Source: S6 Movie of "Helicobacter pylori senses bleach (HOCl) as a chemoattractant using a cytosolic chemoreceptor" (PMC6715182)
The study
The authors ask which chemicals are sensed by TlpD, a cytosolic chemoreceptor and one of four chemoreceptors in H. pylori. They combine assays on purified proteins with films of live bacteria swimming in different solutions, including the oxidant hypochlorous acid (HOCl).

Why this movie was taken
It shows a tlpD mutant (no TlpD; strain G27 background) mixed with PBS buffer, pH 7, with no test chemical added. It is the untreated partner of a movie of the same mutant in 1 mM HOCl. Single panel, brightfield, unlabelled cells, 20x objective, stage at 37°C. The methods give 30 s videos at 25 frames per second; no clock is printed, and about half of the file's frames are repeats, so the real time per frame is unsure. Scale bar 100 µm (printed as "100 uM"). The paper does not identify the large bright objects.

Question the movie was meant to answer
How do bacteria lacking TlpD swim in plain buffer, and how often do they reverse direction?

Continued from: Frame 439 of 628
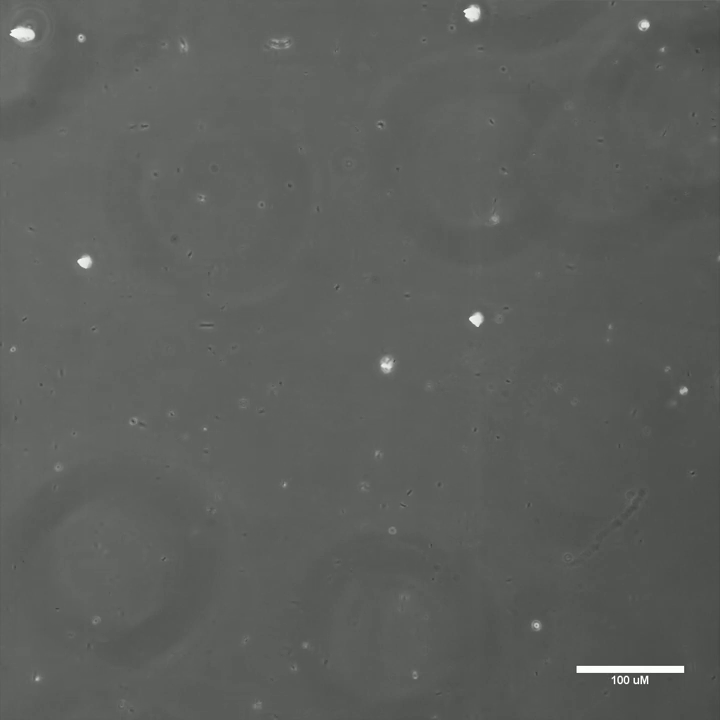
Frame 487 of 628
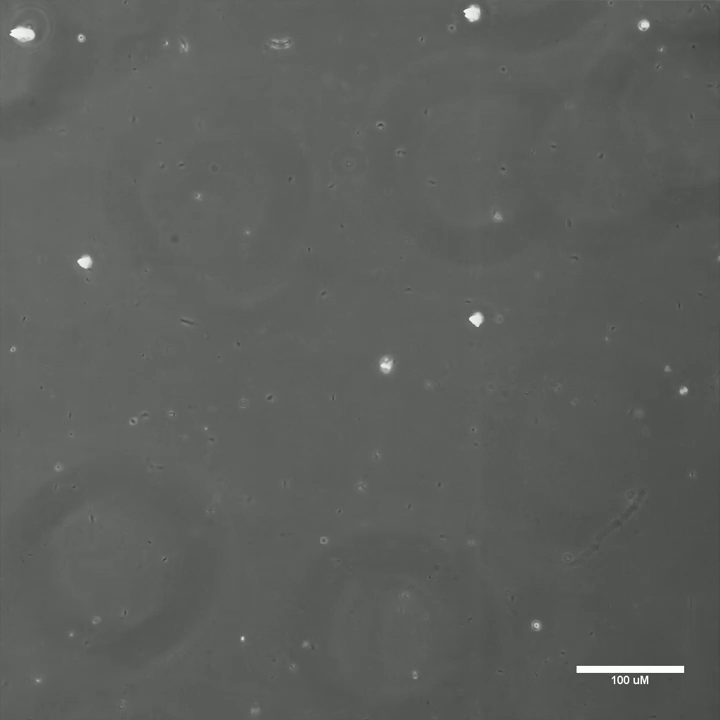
Cells held near the surface all loop the same way while others travel onward, as expected if the motors of the tlpD mutant keep one shared rotation sense. Between the bright clump and the angular body, but above both, a rod goes round a tight orbit about 6 µm across more than four times, once every 11-12 frames, its axis turning with it, as if held at the glass by one end or by its flagella. Farther left, another rod bends through most of a wider loop, about 12 µm across, also anticlockwise. Its body turns along the path, so this is a turn rather than backing up.

The original round body completes another loop about 10 µm across in the opposite, clockwise sense, so one shared eddy cannot be driving them all. The second one continues about 60 µm one way, slowing at the end; this strengthens the case for propulsion, but cannot separate a bacterium from pushed cargo. The elongated rod creeps about 18 µm onward, supporting weak thrust.

None clearly reverses. More than four turns in one sense by the held rod argue against any lasting switch of its motor, though very brief ones could be missed.

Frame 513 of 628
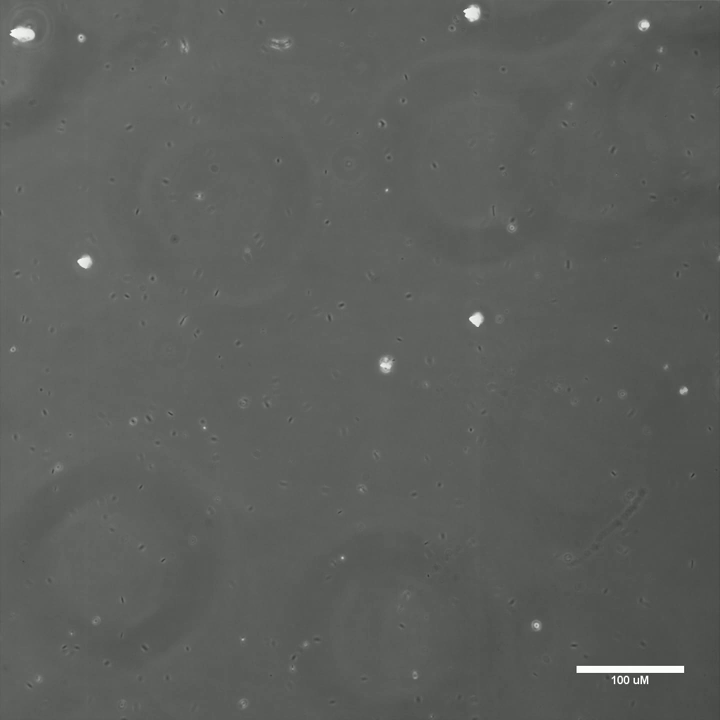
Sustained running continues without TlpD. Left of the bright clump, a rod swims about 75 µm in 26 frames on a nearly straight course, aligned with its path and moving forward at every sampled moment. This again fits a motor holding one rotation sense with little effective CheY-P.

Other cells swim in curves. Near the end of that run, the wide-looping rod bends through roughly a quarter turn or more over about 20 µm. Farther up, another turns the same way, gradually and more slowly at the end. The round body curves oppositely through nearly half a turn, but on an open arc that carries it about 16 µm away, while the long cell's outline stays behind. That again favours changing surface contact over a fixed tether.

The tightly circling rod keeps spinning in place, about two and a half turns in its usual anticlockwise sense, so its motor is active while the cell is probably held at the glass. Gradual bends are not reversals, and I see none here. The final abundance of faint cells is another encoding refresh, so the reversal rate remains unmeasured.

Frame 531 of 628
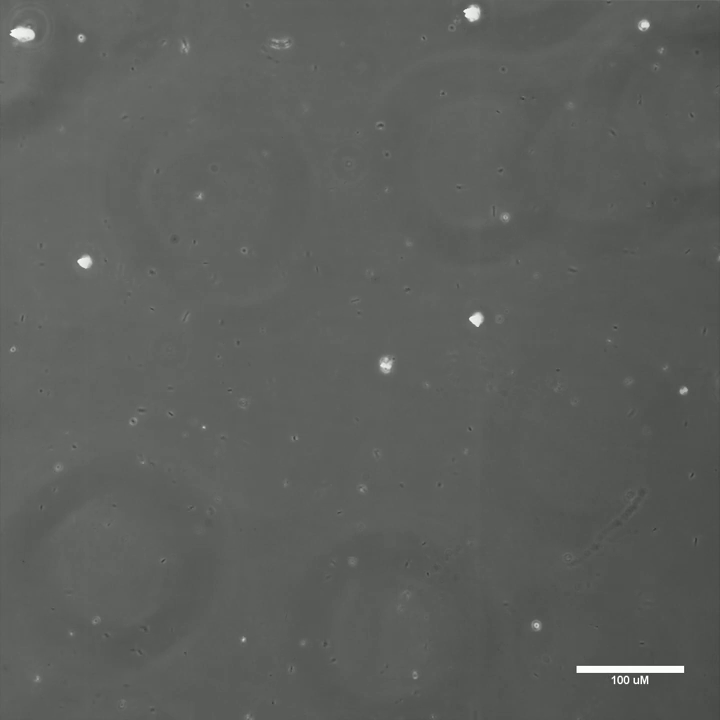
Two neighbouring rods swim in nearly opposite directions, good evidence that each tlpD mutant cell is driven by its own flagella rather than by shared flow. Above and left of the bright clump, one covers about 45 µm toward the place the other left. The other travels about 35 µm the opposite way, its path bending gradually. Both keep advancing through each sampled moment, as expected if their motors hold one rotation sense with little effective CheY-P. A third rod, left of the long cell, covers about 30 µm while its axis turns with its curved path, so its change of heading is steering, not backing up.

The round body bends its open arc into roughly half a loop about 11 µm across beside the almost stationary long cell, again fitting variable surface contact. The tightly circling rod completes about one and a half more turns in its place, still in the sense opposite to the round body, so it is held rather than idle.

The faint cells fade through encoding, not loss of motility. I see no clear reversal, but the population rate remains unmeasured.

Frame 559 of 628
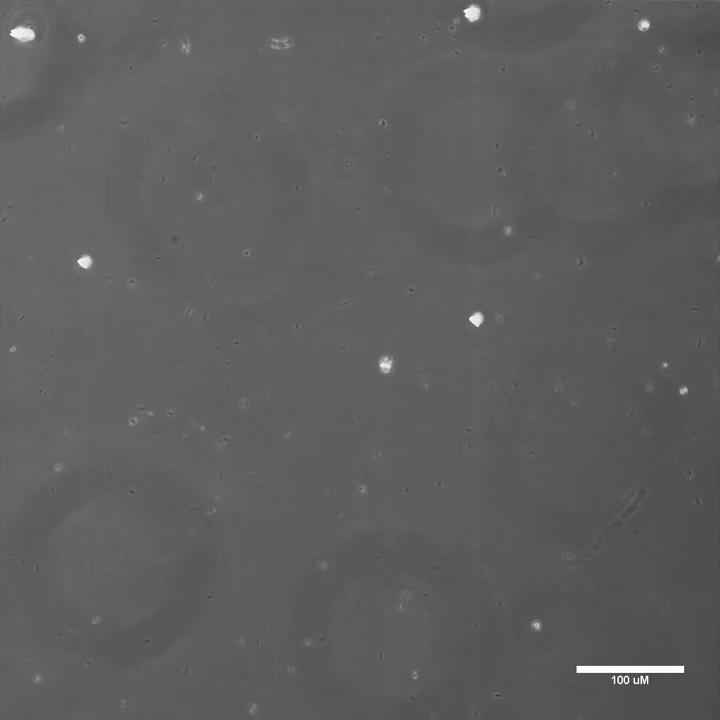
Several tlpD mutant cells now swim on arcs bending the same way, while the round body bends the other way. One rod, probably the one I last saw curving left of the long cell, travels about 55 µm, passes close to a fixed rod and veers steadily through roughly 65-70°. Farther right, another sweeps about half a turn across 18 µm. Below it, a slower rod swings its axis more than 100° while shifting only about 10 µm.

The round body completes an opposite half-loop about 12 µm across, beside the nearly still long cell. Shared handedness would fit motors turning one way near the same wall; the round body may be near the opposite wall, but I cannot tell.

Another rod probably runs nearly straight for about 90 µm toward the round body, though its identity rests on sparse samples. None visibly backs up, consistent with little effective CheY-P, but the reversal rate remains unmeasured.

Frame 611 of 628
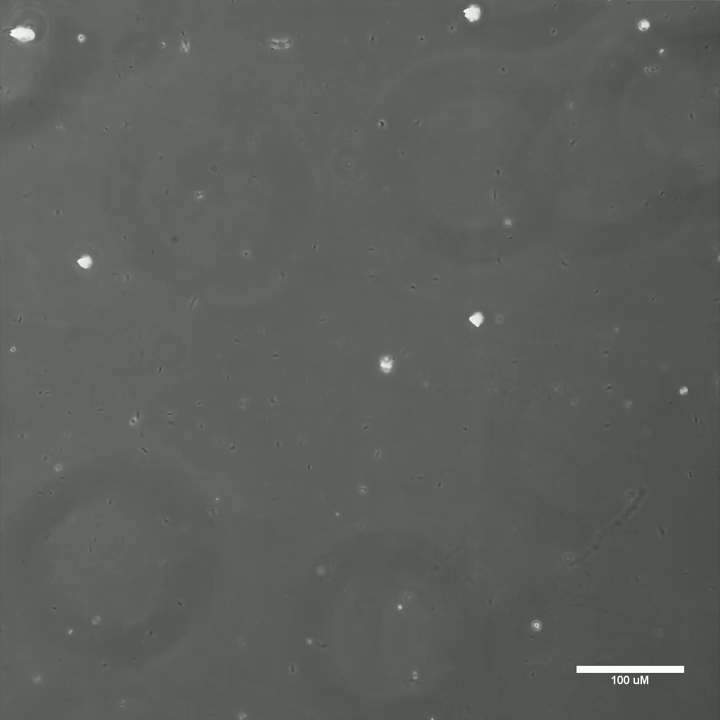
Steered turns, rather than visible motor switches, still account for the heading changes I can follow in the tlpD mutant. Below and right of the round body, a rod probably traces about half a loop roughly 16 µm wide. Its direction of travel nearly turns around, but its axis swings through more than 100° along the way, passing through a crosswise orientation. A cell backing up would instead retrace its path without turning its body, so counting this as a reversal would be wrong.

The round body completes slightly more than one circle, about 13 µm across, in the opposite and unchanged sense. Its loop has closed again after the earlier open arcs, which fits renewed confinement near the glass. Between them, these opposed turns again suggest local propulsion, while the long cell barely tilts.

Farther up, a rod probably runs about 30 µm on a gently bending course. I see no clear reversal, which fits little effective CheY-P at these motors, but brief switches and a population rate remain unresolved.

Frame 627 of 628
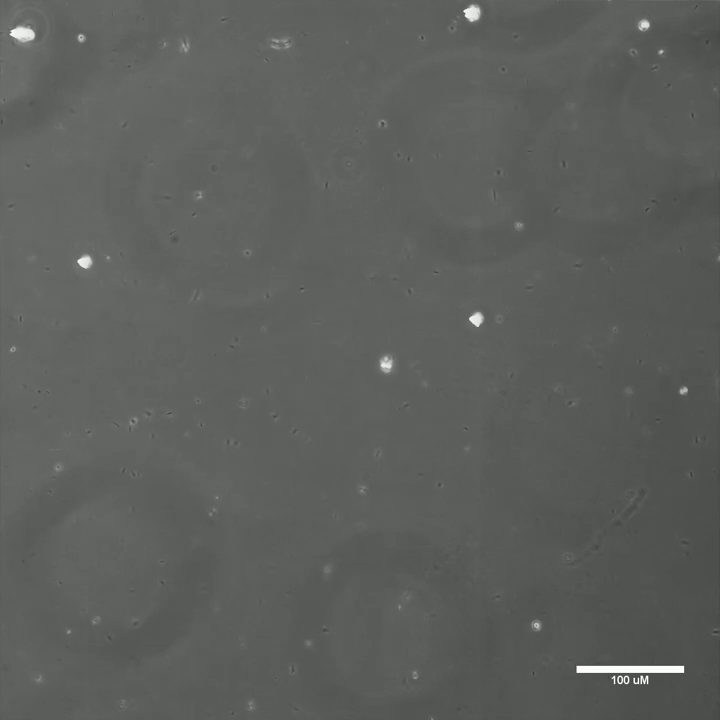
The film ends with the tlpD mutant still powered and steering. Two rods to the right of the long cell turn the same way as they swim. The upper one travels about 22 µm while its axis swings through roughly 50°. The lower one swings about 40° and advances about 12 µm, mostly late. Neither retraces its path, so these are curved runs, not reversals. The round body turns the opposite way, now on an open arc of about 11 µm that carries it away from the motionless long cell, so its hold near the glass has probably loosened again.

Across the movie, flagellar propulsion clearly does not require TlpD. Long forward runs, and clear bends by in-focus rods that nearly all go one way, fit motors that keep one rotation sense with little effective CheY-P, although low kinase output is inferred. The one clear back-and-forth, soon after frame 140, shows that switching remains possible but is rare in the cells that can be followed. Faint cells, short tracks and repeated frames still prevent an exact rate per second, and only comparison with wild type and the HOCl partner movie can show what losing TlpD changes.

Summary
*H. pylori* swims by rotating a polar tuft of flagella. From other work, chemoreceptors acting through CheA and CheY-P promote the motor switch that makes a cell back up; counterclockwise, forward rotation is the default [PMC7834020]. Without TlpD, the remaining receptors should still be able to feed this pathway. Time is given by frame because the real interval is unsure.

Directed swimming is evident by frame 31 and lasts to frame 627, so TlpD is not required for propulsion. Swimmers typically cover about 2 µm per frame, with long runs of about 70 µm (frames 129-159), 80 µm (159-215) and 75 µm (487-513), passing neighbours that stayed put. Two neighbouring rods swam nearly opposite ways (513-531), which shared flow cannot explain. When in-focus rods turned, they nearly all turned the same way: of the long tracks, 102 bent more than 90° anticlockwise and none clockwise. One rod spun in place in that sense throughout, once every 11-12 frames. A long cell pivoted the same way and advanced briefly (215-257), while a round body circled the opposite way, its path opening and closing. Motility was sustained but uneven between cells, with no clear population-wide change.

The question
These mutants swim smoothly, in straight runs or one-handed curves, and rarely reverse. I found one clear reversal: a rod backed up about 13 µm over frames 141-153 at about half its forward pace, its body unturned, then went forward again. That is one back-and-forth in roughly 16,500 cell-frames of tracked swimming. It is a minimum, because brief reversals, faint swimmers and broken tracks are missed. The near turnaround at frames 559-611 was a curve. Near a wall, *H. pylori* circles one way when pushed from behind and the other way after its motor switches [PMC7834020], so the single handedness supports motors staying in one sense, probably the default with little CheY-P. In the wild-type buffer movie, long tracks bent both ways (51 anticlockwise, 43 clockwise) and cells visibly backed up. Losing TlpD thus goes with fewer reversals, although cell density and speed also differed between the films. A stop- and reversal-promoting role for TlpD in low-energy medium is known [PMC4820699], and buffer without nutrients may be such a condition. Any HOCl effect needs the partner movie measured the same way.

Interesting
First, the round body circled clockwise for all 628 frames, while in-focus rods turned anticlockwise. Most other out-of-focus bright bodies (28 of 34 that clearly turned) also went clockwise. The simplest reading is cells with the same motor sense near the opposite wall; the reversing rod itself became a pale round halo as it left focus (157-167), so the round body is probably a defocused bacterium. I am sure of the opposed turning, less so of its cause. Depth-resolved tracking with labelled flagella would test it.

Second, cells that stay put are not all alike. Some are still, but seven orbit in place, all anticlockwise, so their motors work while the cells are held. The still ones could be adherent, de-energised or lacking flagella. Membrane-potential and flagellar labels, plus surfaces treated to prevent sticking, would separate these.

Third, the long cell, about 10 µm, pivots and stalls intermittently, and its later burst is led by the same pole as its first run. It may be a filament with delayed division whose flagella push against surface contact. Its turning is certain; filamentation is a guess. Membrane, DNA and flagellar stains would show whether it is undivided and where it is pushed from.

